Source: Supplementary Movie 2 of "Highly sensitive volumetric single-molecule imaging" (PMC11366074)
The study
The authors combine inclined (HILO) laser illumination with a stepped glass element, the "layer cake", in the detection path. It is designed to stretch the focus along z, so that a deeper volume is projected onto one 2D image without z-scanning. They call this 2.5D microscopy (2.5DM) and test it on beads, immunostained cells and single-particle tracking.

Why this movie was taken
It is the live-cell tracking test. Living U2OS cells (human) were incubated for 6-24 h with 40-nm neutravidin-coated fluorescent beads, which they take up by endocytosis. The only signal is bead fluorescence, shown in grey; the cell itself is not labelled. Left: conventional widefield detection. Right: 2.5DM. The panels seem to show the same region, but whether they were recorded simultaneously or one after the other is not stated. Imaged at 40 frames per second (25 ms per frame); 200 frames would be about 5 s if none were skipped. No clock is printed. Scale bar 2 µm.

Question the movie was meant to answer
How do the beads look and move over time in the cell, and how does following individual beads compare between the two detection modes?

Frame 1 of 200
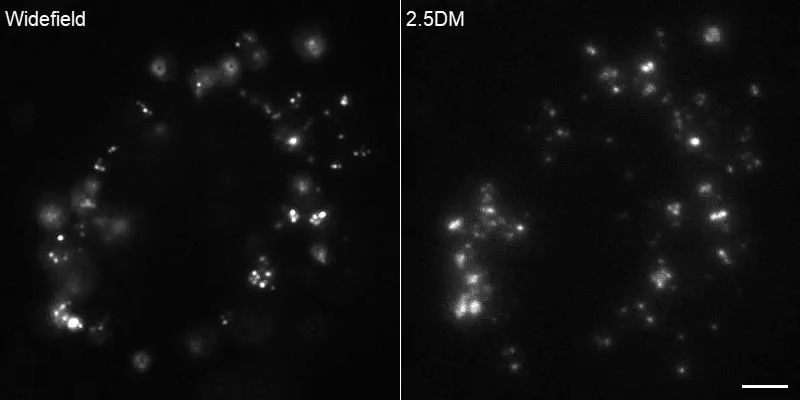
A living U2OS cell has swallowed 40-nm beads, and because only the beads fluoresce, they reveal the compartments that carry them. In cells generally, endocytosed cargo passes from early to late endosomes and lysosomes over tens of minutes to hours. Dynein and kinesin haul lysosomes along microtubules at around 0.6 µm/s, with a wide spread that exceeds 1 µm/s (PMC3908945), between spells of confined jiggling in the crowded cytoplasm. After 6-24 h of uptake, most beads here are probably in late endosomes or lysosomes, though no marker confirms it; in endothelial cells, 40-nm polystyrene beads already overlap lysosome markers at 4 h (PMC3425083). At 25 ms per frame, the movie can test which carriers are tethered, which wander and which are transported, and whether they can be followed as they change depth.

At the start, the bead-filled compartments surround a nearly empty region roughly 10 µm across, most likely the nucleus, which endosomes cannot enter. Many sit in tight groups, consistent with clustered endosomes or lysosomes, while others lie singly; a spot may hold several beads. The carriers occupy several depths: in widefield some are sharp, while others spread into haloes and rings, which are defocused beads rather than hollow vesicles. 2.5DM shows the same overall arrangement with fewer haloes, but only some groups coincide. Others sit about 0.5-1 µm away, including one of two neighbouring groups that are both in focus in widefield, so the carriers probably moved between two separate recordings. One frame cannot yet show who is moving.

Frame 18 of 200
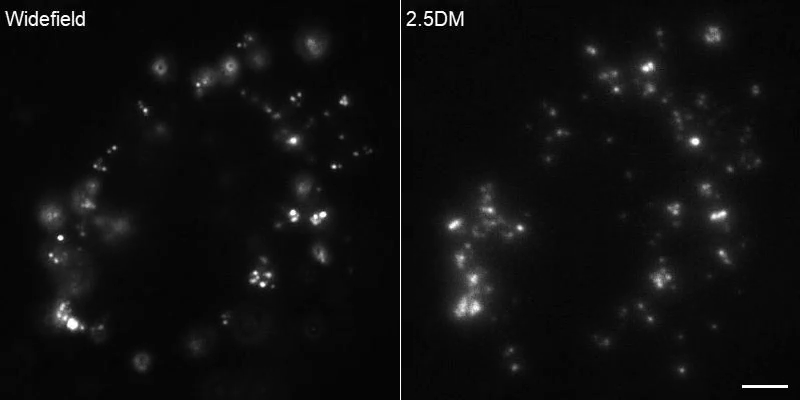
Over roughly 0.4 s, the carriers mostly jiggle in place, and none makes a clear directed run. A carrier hauled at 1 µm/s would have covered about 0.4 µm, a fifth of the scale bar, yet nearly every compartment stays beside the same neighbours around the presumed nucleus. The small moves are within groups: at the lower left of the cell, spots in the dense cluster shift against one another while the cluster stays put, and small groups along the upper rim change their spacing slightly.

This confinement fits beads enclosed in organelles that are probably held by the cytoskeleton, by membrane contacts or by crowding. A free 40-nm bead would be expected to diffuse much farther in this time. Active forces may add to the thermal jiggling, but so short a window cannot separate them.

Most haloed carriers in widefield keep nearly the same blur. One exception is a hazy carrier on the upper rim, where a second sharp spot emerges beside the first over about 0.2 s. A bead there has probably moved a little toward the focal plane, so small depth shifts occur inside a carrier that itself stays put.

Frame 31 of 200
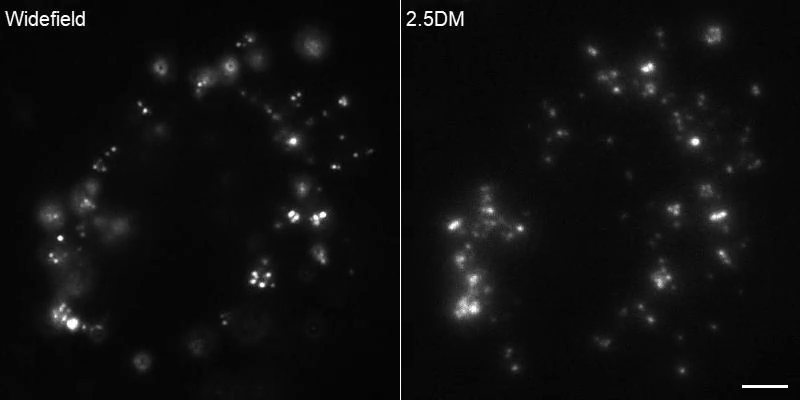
Over another 0.3 s or so, the carriers remain confined and none makes a clear run, but their contents or close neighbours are rearranging. Beside the presumed nucleus, on the right, one tight group in widefield changes from two spots stacked one above the other to a more diagonal arrangement, while its centre hardly moves. The many-spot group below it also reshuffles slightly within about 1 µm.

At this scale, the spots could be beads moving inside one large late endosome or lysosome, or small organelles touching and jostling. Without a membrane marker, the movie cannot separate the two. Either would let spots shift locally while the group stays held.

Some depth motion is also possible: in widefield, the halo above the paired groups gains a brighter core, while the carrier at the upper right edge becomes more diffuse. These changes fit small axial shifts or rotation, so blur is not completely fixed. Large depth changes still look unlikely.

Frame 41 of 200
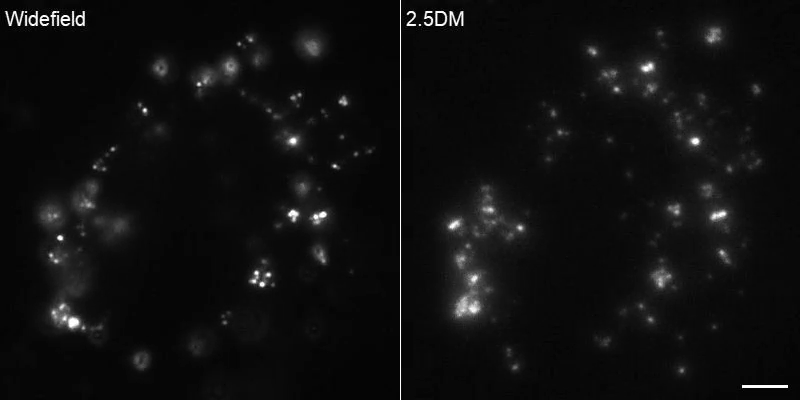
The carriers stay confined for another 0.25 s, and no new kind of motion appears. A motor-driven carrier at 1 µm/s would have moved about 0.25 µm, enough to stand out from its neighbours. Yet the lone bright compartment left of the presumed nucleus, the short rows along the upper rim and the isolated spots at the right all keep their places.

What movement there is stays inside groups. The spots of the dense lower-left cluster shift slightly, and the left-hand group of the bright pair right of the presumed nucleus opens from a diagonal pair into a small arch, without any spot leaving. That fits beads or small organelles jostling within a held compartment or cluster. Since about 1 s has now passed without clear travel, tethering or crowding looks more likely than a brief pause shared by chance, though pauses of several seconds are known in other cells.

The ring at the upper left of the cell barely changes, so that carrier probably keeps its depth. The halo above the bright pair behaves differently: it loses its bright core over the last 0.1 s while staying in place, which fits a bead slipping back out of focus or away from its neighbours.

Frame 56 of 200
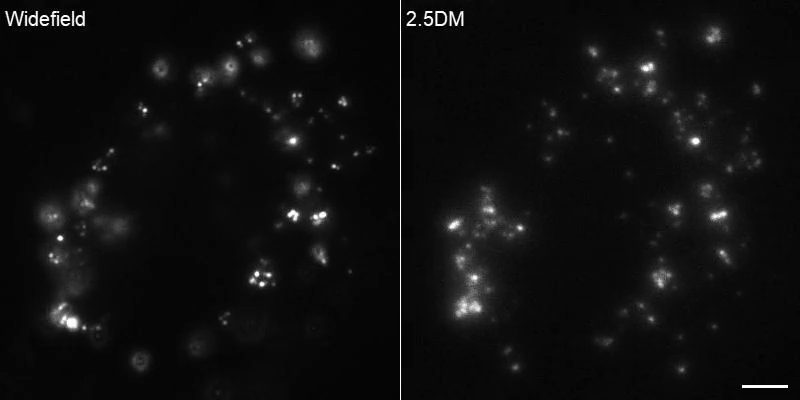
The dense lower-left cluster reorganises internally while staying anchored, and the other carriers remain confined. Over about 0.4 s in widefield, the small spots along the cluster's upper edge go from a curved, beaded group to a short diagonal streak, while its brightest spot hardly moves. Because neighbours shift relative to that fixed spot, this is real local motion rather than drift of the cell or stage. The matching cluster in 2.5DM also changes its spot pattern, though matching single spots between panels is unsafe.

The moves stay within roughly a micrometre and no spot leaves, so beads are probably jostling inside a large late endosome or lysosome, or among small organelles packed together. The brightest spot may be a clump of beads, which would diffuse more slowly, or a more firmly held carrier. The streak could be two close beads or one moving during the 25 ms exposure.

After about 1.4 s there is still no motor-like run, which further supports tethering or crowding without excluding a long pause.

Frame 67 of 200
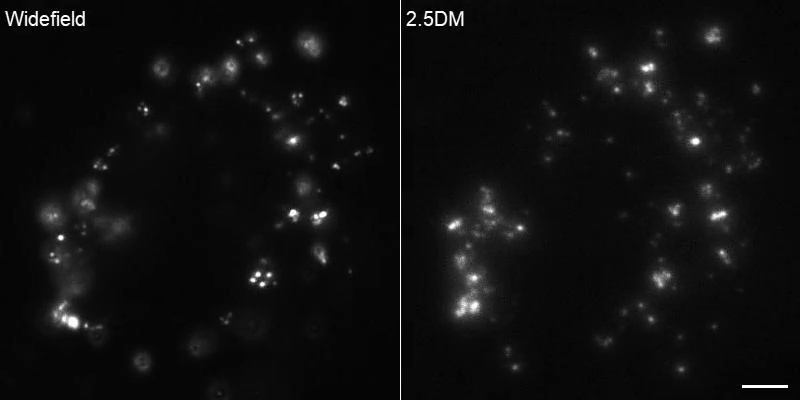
One carrier at the upper left of the presumed nucleus begins to change depth, while the dense lower-left cluster keeps reshuffling inside and no carrier makes a clear run in this further 0.3 s. In widefield, this carrier had been a crisp ring with a dark centre; now its centre fills in and its ring dims by about a tenth. Its bead or beads are probably moving axially, since sharp carriers elsewhere stay sharp and the focus has not drifted.

In the cluster, the streak on the upper edge lasts about 0.1 s, then gives way to a looser string of small spots. A shape held over several exposures fits two or more close beads better than one bead blurred by motion, narrowing the choice left open earlier. The brightest spot lengthens slightly without leaving its place, perhaps as beads within it, or beside it, shift.

The same behaviour appears in the compact group at the lower right of the presumed nucleus, whose beads change spacing slightly while the group stays put. Its bright spots remain separate, so these beads are probably not fused into one rigid clump.

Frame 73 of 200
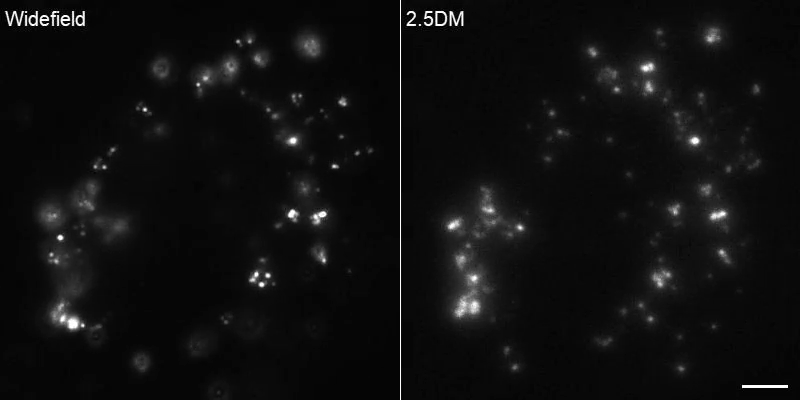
A faint spot beside the lower-left cluster closes in on its brightest neighbour in this brief 0.15 s, while the other carriers stay confined. In widefield, the gap between the two narrows steadily by roughly 0.17 µm, almost all of it from the faint spot moving, and so reverses an outward creep of about 0.3 µm over the movie so far. The approach is close to 1 µm/s, a speed a motor could produce, but the step is so short that jiggling of a loosely held bead or small organelle explains it equally well. Only continued travel in one direction would favour transport.

The upper-left ring dims further and looks uneven, so the depth change begun in the last interval continues in the same sense.

The small beads on the cluster's upper edge also shift again without leaving it. The group at the lower right of the presumed nucleus keeps almost the same arrangement of bright spots, so its beads hardly rearrange over this interval. They may be in a more crowded or viscous compartment, or in separate organelles held side by side; the bead signal cannot tell which.

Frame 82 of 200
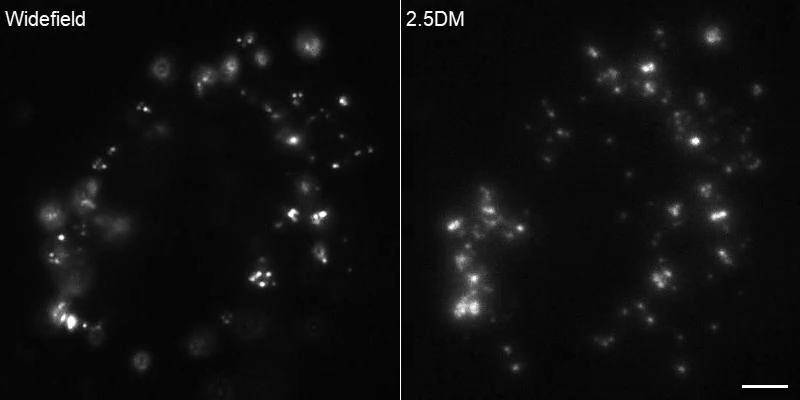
The faint spot beside the lower-left cluster reverses course, which argues against the motor-driven approach considered in the last note. In widefield, it stays close to its bright neighbour for about 0.1 s, then the gap reopens by roughly 0.15 µm over the next 0.1 s or so. Most of this comes from the spot moving outward, while the bright neighbour lengthens and shifts slightly the other way. This back-and-forth fits a bead or small organelle on a loose tether or in a crowded pocket, although brief motor pulls in opposing directions could look similar.

The group at the lower right of the presumed nucleus is also not as fixed as it seemed. Early in the interval, its left-hand spots draw together into a short diagonal row, while its lowest spot stays nearly in place. Its beads, or small organelles packed together, therefore still have room to shift, in bursts between quieter spells. After about 2 s, no carrier has left its neighbourhood.

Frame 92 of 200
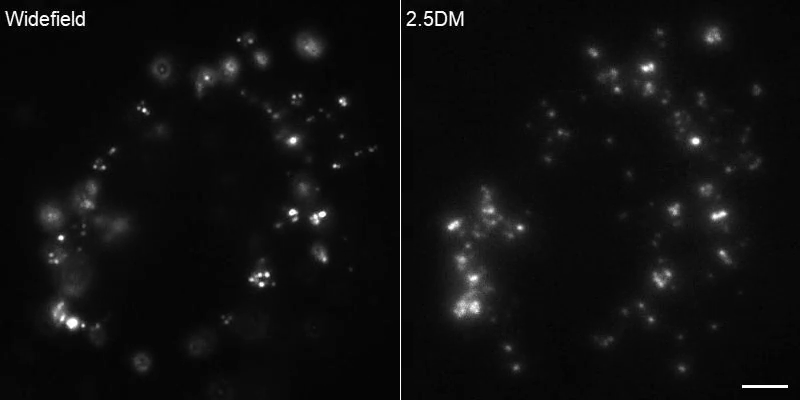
The upper-left carrier settles at a new apparent depth, while the other carriers stay confined for another 0.25 s. In widefield, its uneven patch becomes a wider, fainter ring with a bright dot at its centre midway through the interval. Ring-and-dot patterns are what a defocused bead gives, so this carrier has been moving away from focus over the last second; it has also shifted about 0.1 µm toward the presumed nucleus. No other carrier follows it, so this is its own motion.

In the lower-left cluster, the brightest spot goes from elongated to rounder within about 0.1 s and then stays round, without leaving its place. That favours at least two beads or bead clumps that can move relative to each other over one rigid clump, although rotation of an elongated clump would look similar. The faint spot beside it moves no more than about 0.1 µm, so it still looks loosely held rather than transported.

Above this cluster, a bent bar of beads contracts into a more compact spot at the end of the interval. On the upper rim, a hazy carrier loses the sharp spot at its edge, while the one nearer its centre becomes rounder and sharper over the last few exposures. Its beads are probably moving through focus in different directions, without the whole carrier changing depth.

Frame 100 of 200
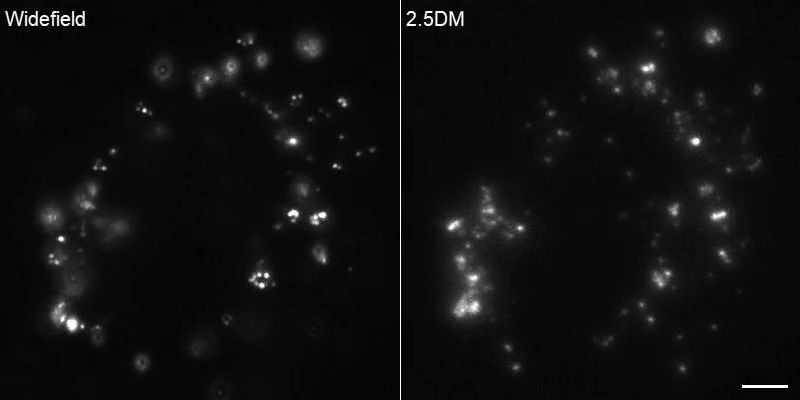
Several carriers seem to be shifting their beads slightly in depth while keeping their places in the cell. In widefield, the broad haze just above the lower-left cluster develops a small ring with a central dot over the last few exposures, so a deeper or shallower bead has probably moved or separated from its neighbours. Over the same 0.2 s, the small trio on the lower rim fades from three distinct spots into a faint ring-like patch, as its beads drift slightly out of focus or rearrange. Since most sharp carriers stay sharp, a shift of the whole cell or the focus is unlikely; the motion is local.

Left of the presumed nucleus, two faint stacked spots merge into a short vertical streak that persists for about 0.1 s, which fits beads or small organelles coming closer together rather than one passing by. The bright lower-left spot and its faint neighbour hold their spacing. After about 2.5 s, still no carrier makes a directed run.

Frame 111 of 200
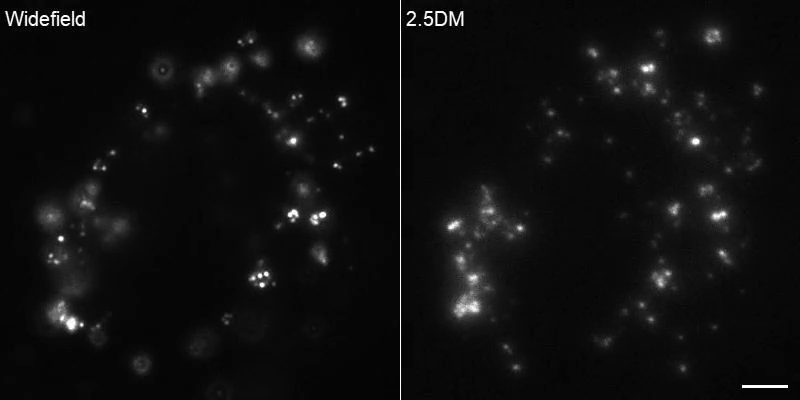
Several of the small rearrangements in the last note now reverse, so the beads there are probably wandering back and forth within confined spaces rather than being carried up or down. In widefield, the ring with a central dot above the lower-left cluster fades back into haze within about 0.1 s. The patch on the lower rim becomes distinct spots again, and the vertical streak left of the presumed nucleus separates into two spots after about 0.1 s. That last change weakens the idea of a lasting approach: those beads or organelles met only briefly.

On the upper rim, the hazy carrier loses the sharp core it gained earlier, and a neighbouring compact ring smears out. Beads there have probably shifted in depth or rearranged, while both carriers stay in place. The bright lower-left spot and its faint neighbour keep their spacing. After about 2.8 s, still no carrier makes a directed run, although jiggling and brief opposing motor pulls remain hard to tell apart.

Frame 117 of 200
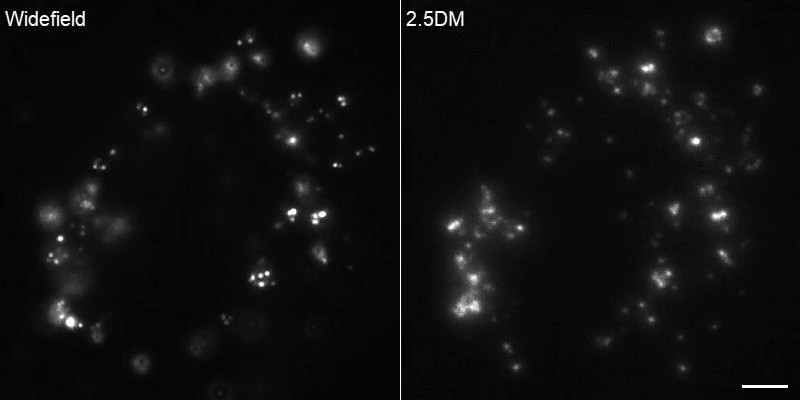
The carriers stay confined through another 0.15 s, and only their contents or closest neighbours rearrange. In widefield, the bent bar of beads left of the presumed nucleus gathers into a more compact spot by the end, much as it did about 0.6 s earlier. A bar that spreads and regathers fits beads wandering within a held space better than beads permanently stuck together, though a small clump turning in depth could look similar.

Right of the presumed nucleus, both groups of the bright pair rearrange over the last 50 ms: the left-hand one becomes more compact, and the broad lower part of its partner tightens into a distinct spot, while neither group moves as a whole. The carrier at the upper right edge regains a brighter core inside the same halo, so beads there have probably shifted slightly in depth or come to overlap.

The lower-right group keeps nearly the same arrangement, and the bright lower-left spot and its faint neighbour keep their spacing. After about 2.9 s, there is still no directed run.

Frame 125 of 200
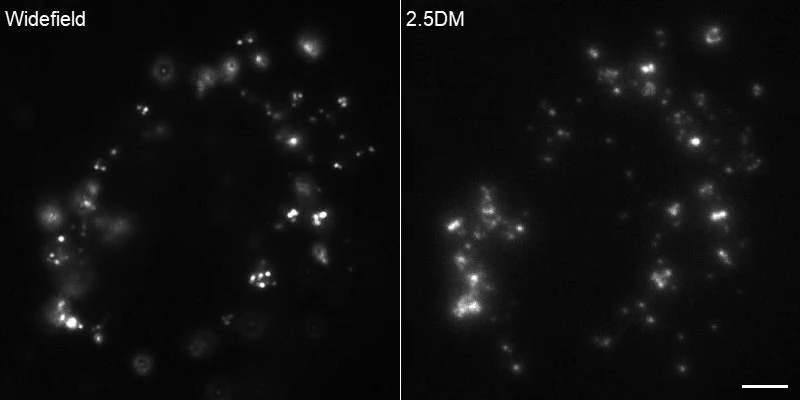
A bead-filled carrier beside the lower-left cluster changes abruptly while staying in place, so its contents have probably shifted in depth or come together. In widefield it is a small hollow ring for most of this 0.2 s, then brightens into a compact spot near the ring's centre over the last 50-75 ms. The faint spot just above it and the neighbouring cluster stay where they were, so a shift of the whole cell or focus is unlikely. A bead wandering toward the focal plane fits best, but several beads closing together could look similar. So quick a change suggests those beads still have room to move; whether it lasts is not yet known.

In the cluster itself, the beads along the upper edge and next to the brightest spot rearrange slightly, while the brightest spot holds its place. The right-hand group of the bright pair across the presumed nucleus also draws closer together. After about 3.1 s, still no carrier makes a directed run.

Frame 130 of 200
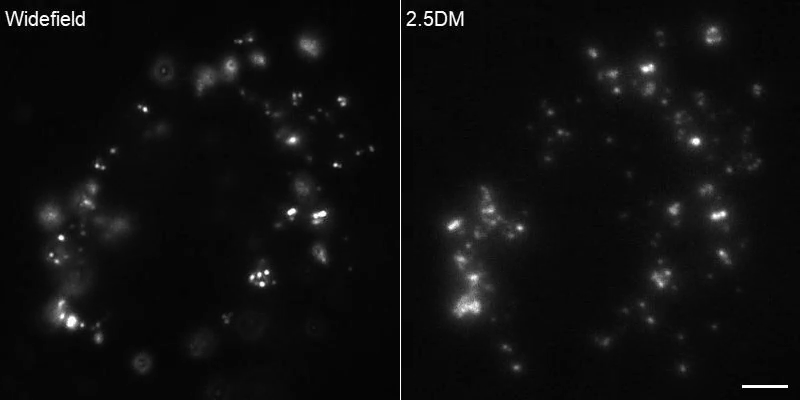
Beads in the bright pair of groups right of the presumed nucleus rearrange together with no net travel, so their confined spaces still allow quick local motion. Over about 75 ms in widefield, the left-hand group goes from a small triangle to a short diagonal bar as its lower spot dims. The right-hand group spreads from a clump into a bar, reversing the drawing together seen in the last note. Both bars then hold for the last 50 ms. Their near-simultaneous change could be chance or a shared local jostle, such as a brief cytoskeletal tug, and one event cannot distinguish these.

The carrier at the upper right edge loses the bright core it had regained, while its haze stays in place, which fits beads wandering slightly in depth and back. Beside the lower-left cluster, the carrier that had just turned compact does not clearly return to a hollow ring, so that change has lasted at least 0.1 s. After about 3.2 s, there is still no directed run.

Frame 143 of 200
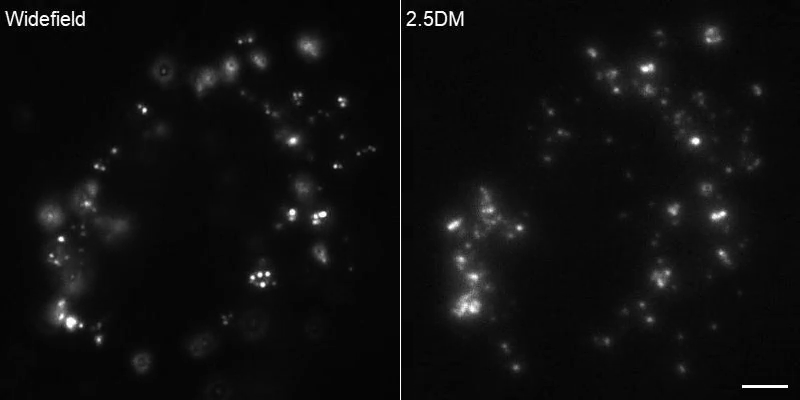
The carriers stay confined for another 0.3 s, while beads in several of them revisit arrangements seen before, as expected for wandering within a bounded space. In widefield, the haze above the lower-left cluster regains a faint ring with a central dot over the last 50 ms or so, much like the one that appeared and faded about 1 s earlier. A bead there probably moves back and forth through a small depth range. Left of the presumed nucleus, the bent bar of beads again gathers into a compact spot, its third such contraction, but this time a bead at its end stays apart.

The paired bars right of the presumed nucleus do not last. The left-hand group becomes two nearly stacked spots, and the right-hand group opens into separate spots, so whatever aligned them was brief.

At the far right, the cell's outermost bright spot resolves into two close ones, about 0.2 µm apart, so at least two beads or small organelles were sharing that place.

In the group at the lower right, the upper three spots only settle into a flatter row, and the bright lower-left spot and its faint neighbour keep their spacing. After about 3.6 s, there is still no directed run.

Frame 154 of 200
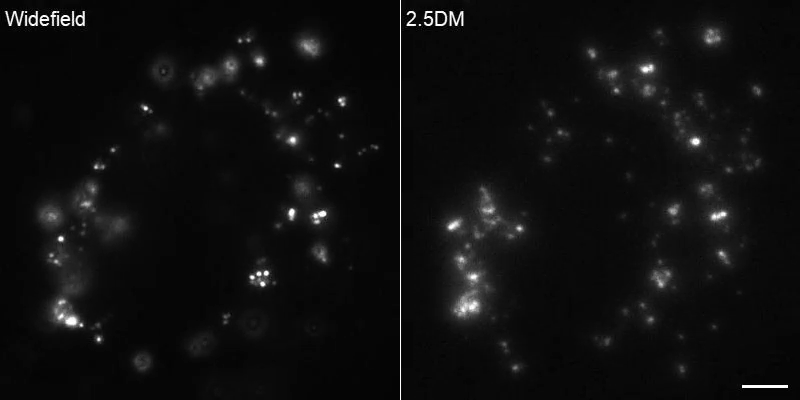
At the far right, the outermost pair of spots shifts outward together by about 0.14 µm in this 0.3 s, while the other carriers stay confined. That is slower than a typical motor run and still too short to tell from drifting on a loose tether, but it is one-way motion away from the presumed nucleus.

The lower-left cluster rearranges most. In widefield, its upper-edge beads spread into a looser patch. Over the last 50 ms or so, the brightest spot stretches toward them without the cluster moving. Its faint outer neighbour keeps its spacing, so this is local movement, either of beads within the bright spot or of a bead closing in beside it.

Left of the presumed nucleus, the compact spot opens back into a bar within about 0.15 s, so that contraction was again temporary. The ring with a central dot above the cluster fades into haze. On the upper rim, a hazy carrier regains a bright core in place, probably as a bead returns toward focus or beads overlap.

By contrast, the carrier beside the cluster that turned compact about 0.7 s ago is still compact, so its beads may have settled there. After about 3.8 s, no carrier has made a clear, long run.

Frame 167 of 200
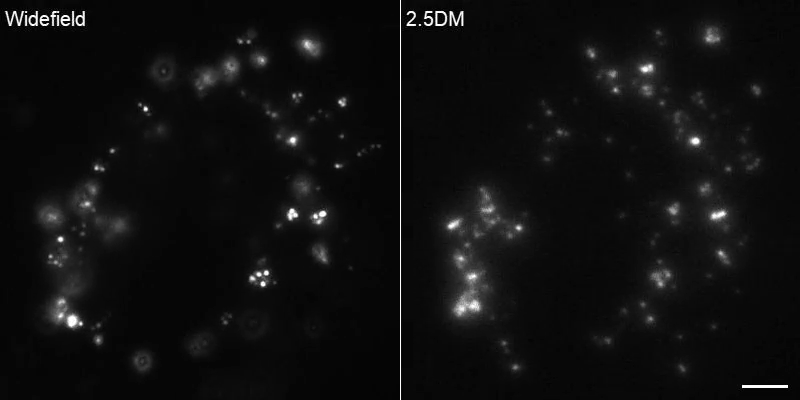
The outermost bead at the far right makes the most directed step so far: in widefield it leaves its neighbour, moves outward by another 0.12 µm or so within about 0.15 s, and then parks. With the drift of the last interval, it has covered about 0.3 µm along a fairly straight path in 0.55 s. Its speed, near 0.6 µm/s, is typical of lysosomes on microtubules in other cells (PMC3908945), so a short motor pull is possible, but one step of this length could also be a chance excursion. Four spots now form a line there, perhaps separate carriers along a shared track.

Elsewhere the carriers stay confined. In the lower-left cluster, the brightest spot rounds up, stretches once more about 0.1 s later and rounds up again, so its beads keep shifting. Its gap to the faint neighbour narrows by about 0.1 µm, mainly because the bright spot shifts toward it. The compact carrier beside the cluster dims and lengthens over the last exposures, which weakens my suggestion that its beads had settled.

Right of the presumed nucleus, the left-hand group of the bright pair opens from two stacked spots into a small triangle, much like its arrangement about 0.9 s earlier. On the upper rim, the hazy carrier loses its sharp core within about 0.1 s, while the one at the upper right edge regains a core. Such opposite changes argue for local bead motion over focus drift.

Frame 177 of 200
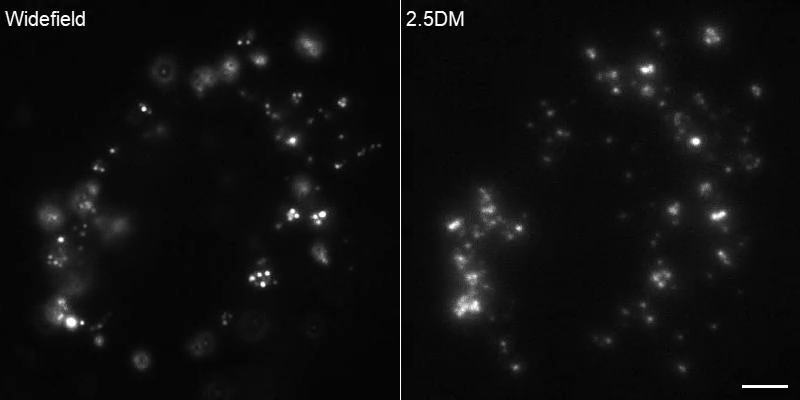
The bright lower-left spot and its faint neighbour move apart again, undoing the approach of the last interval, while the carriers stay confined for another 0.25 s. In widefield their gap stays near 0.4 µm at first, widens by roughly 0.1 µm within about 50 ms and then holds for the last 0.1 s or so. The bright spot shifts and broadens slightly away from its neighbour at the same time. The pair behaved similarly about 2.3 s ago, so this fits beads or small organelles shifting within the same loose tether or pocket better than the start of transport. A brief motor tug that stops remains possible.

The far-right bead that had stepped outward now holds its new place, so its step was a single short one; it neither continues nor springs back.

On the lower rim, a carrier whose ring has kept an uneven, changing texture fills in to a more even spot without moving sideways, so its beads have probably shifted slightly in depth. The carrier at the upper right edge loses its bright core again. The lower-right group keeps its arrangement. After about 4.4 s, there is still no long directed run.

